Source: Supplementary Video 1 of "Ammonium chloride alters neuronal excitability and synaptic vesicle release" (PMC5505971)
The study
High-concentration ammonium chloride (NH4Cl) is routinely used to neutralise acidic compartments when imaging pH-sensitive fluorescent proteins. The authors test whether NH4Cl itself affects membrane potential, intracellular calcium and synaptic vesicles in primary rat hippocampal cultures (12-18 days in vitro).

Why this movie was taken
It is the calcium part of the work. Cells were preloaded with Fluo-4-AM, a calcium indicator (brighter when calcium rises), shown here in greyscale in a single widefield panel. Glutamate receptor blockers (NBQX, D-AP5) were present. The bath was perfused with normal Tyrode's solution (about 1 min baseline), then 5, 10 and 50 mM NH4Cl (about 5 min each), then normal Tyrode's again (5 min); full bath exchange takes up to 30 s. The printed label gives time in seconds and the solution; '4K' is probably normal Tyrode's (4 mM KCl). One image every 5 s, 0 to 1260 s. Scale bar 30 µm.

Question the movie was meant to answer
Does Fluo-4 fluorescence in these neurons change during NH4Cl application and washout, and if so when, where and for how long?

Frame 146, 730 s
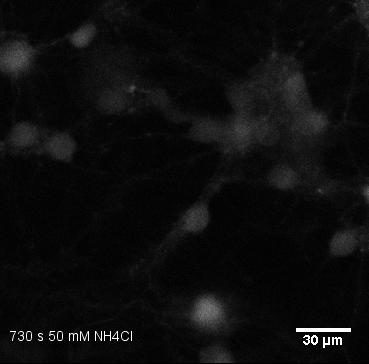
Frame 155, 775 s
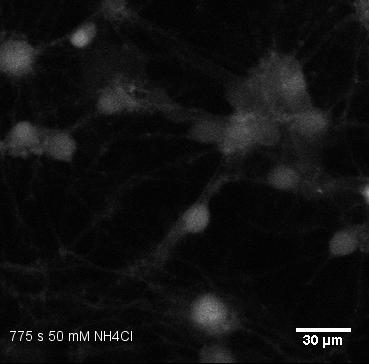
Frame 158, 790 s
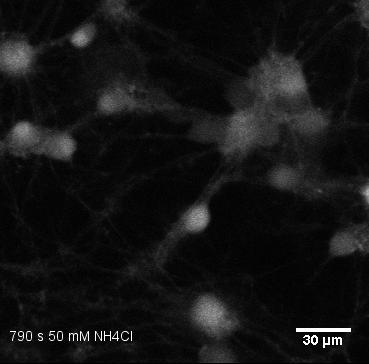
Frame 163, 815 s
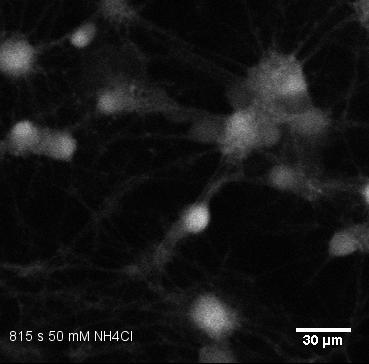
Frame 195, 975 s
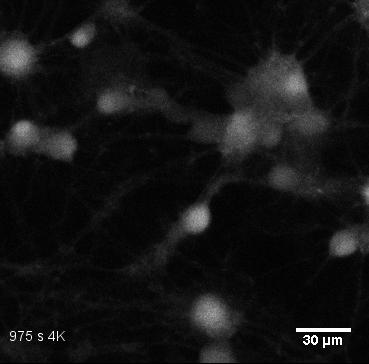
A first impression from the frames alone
One soma rises while its neighbours fall in 50 mM, then falls while they rise on washout. Frames: this soma responds weakly in 5 mM (about 30%), hardly dims in 10 mM, and brightens from about 720 s while nearly all others lose a third of their signal. It reaches about 1.7 times its start by 790 s, stays high, and falls from about 1015 s as the others rise. The large neuron on the same process does not follow it. Knowledge: glia, immature neurons and different neuronal classes differ in potassium permeability, pH regulation and calcium channels. Inference: it may be a different cell type, or a neuron whose depolarisation threshold was crossed only at 50 mM. Its early rise and its fall on washout suggest calcium entry that follows the bath NH4+, with little of the fall that dominates elsewhere.

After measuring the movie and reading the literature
One cell's calcium signal opposes its neighbours' in ammonium
In one dish of cultured brain cells, 1 small cell of 18 brightened at once when strong ammonium arrived and ended dimmer after it was washed away, while the other 17 first dimmed and ended brighter, but what kind of cell it is and why it differs were not tested.

What caused it cannot be tested here: there is no cell marker, voltage, pH or calcium-free control for this cell, and no second calcium movie. What is seen is clear: 1 of 18 somata in one dish ran against the other 17 when 50 mM ammonium arrived and again by the end of washout.

In 5 mM this small soma gave the weakest response (1.30 times start, against 1.61-3.27), and in 10 mM it stayed level while all 17 others lost 0.12-0.29. When 50 mM arrived, all 17 others began to dim at 705-715 s; this cell began to brighten at 720 s, reached 1.66 by 790 s and held 1.56 at 960 s. Across washout it lost 0.64 while all 17 others gained 0.08-0.63. A whole-field pixel search found this one object. Aperture, drift, saturation and background tests do not produce it.

Several measurements narrow the contrast. The neighbours' fall lasts 10-40 seconds; 11 of 17 then climb clearly. The plateau gain alone is only a moderate outlier (robust z 2.1), and six neighbours also dip slightly in the first 20 seconds of washout. The brightening is stronger in one half of the soma, so a small overlying cell is not fully excluded, though both halves show the same signs and ordinary cells have similarly off-centre increments.

Two explanations stand level. It may be another cell type that depolarises and repolarises quickly: 5 mM ammonium depolarises slice-culture astrocytes but not CA1 neurons, and slice astrocytes hold calcium up while ammonium is present. Yet those effects occur at 1-5 mM and include a washout rise that is missing here. Or it may be a neuron at the extreme of a broad range: the paper's sample neuron depolarises over about 90 seconds and recovers within about a minute (Fig 1A), although its averages are slower. A pH or dye effect is less likely: the 50 mM trace fits the authors' description of one, but pH also stepped and held in 5 and 10 mM, where this cell did not.

The paper's Fig 2 and S1 plot averages and report no such cell. The nearest work opened, PMC4143319, already shows ammonium-dependent calcium plateaus that differ between astrocytes. What remains new is one opposite-sign cell beside 17 others: genuine, unidentified, and of modest interest at n = 1.

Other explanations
(1) Ordinary neuron at the end of a range: about 40%, equal to the best. The same 50 mM entry comes earlier and stronger and hides the shared dip and rebound. For: patched neurons average 446 s to steady depolarisation and 223 s to recover, but the sample neuron in Fig 1A depolarises about 20 mV within about 90 s and repolarises within about 1 min of washout, similar to S*; somata vary widely in 50 mM and plateau z is only 2.1; 6 of 17 others start washout with a small fall; small patches rise by 735-750 s. Against: no intermediate soma; rise of 0.1 by 725 s against 755-805 s in the 17 others; weakest 5 mM response.
(2) Mainly pH, dye-compartment or volume effect: about 15%. For: in 50 mM S* meets the authors' own description of a pH signal (immediate, sustained, falling on washout). Against: BCECF also steps and holds in 5 and 10 mM (Fig 2D), S* does not; Fluo-4 was insensitive to NH4Cl in the spectrofluorometer (Fig 2E).
(3) Artefact or overlap: about 5%. Focus, drift, saturation and background do not make it; the neurite alongside is dim at 720-735 s. An overlying small cell would shift the finding to that cell.

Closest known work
Nearest: PMC4143319 (opened at passages): Fura-2 in slice astrocytes; calcium plateau while ammonium is present, cell-to-cell differences (transient in about 40%, plateau in about 90%), not mimicked by a pH change. Same: sustained rise that depends on ammonium. Differs: 1-5 mM, 10-20 min to develop, extra rise on washout, incomplete recovery.
PMC5505971 (source, opened): same preparation and population response; no outlier reported and its mean 50 mM rise persists through washout.
PMC11473415 (opened at passages): 5 mM NH4Cl depolarises astrocytes but not CA1 neurons; cites Stephan 2012 on Kir4.1 (not opened). Differs: electrophysiology, lower dose.
PMC5414667 (opened at passages): cultured astrocytes, 1-20 mM; transient calcium rises on application and on removal. S* instead plateaus and falls on removal.
Left as new: one cell with opposite sign to 17 neighbours at both 50 mM solution changes. Ten searches did not find this reported.

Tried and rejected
Focus change (integrated signal, apertures 5-19 px), drift, saturation, repeated frames, global against local background: none makes the effect. Spill from the large left neuron (falls as S* rises) or adjoining neurite (dim at 720-735 s). A flat upper patch and cell-cluster sheet as further cases: both rise in 50 mM but rebound on washout. Overlying cell: increment maps are off-centre, but so are those of three of four comparison cells; unresolved. Correcting S* by the dip of weak responders moves onset to about 710 s but assumes a shared dip; not relied on. My earlier argument that S* is too fast for a neuron was dropped after viewing Fig 1A.

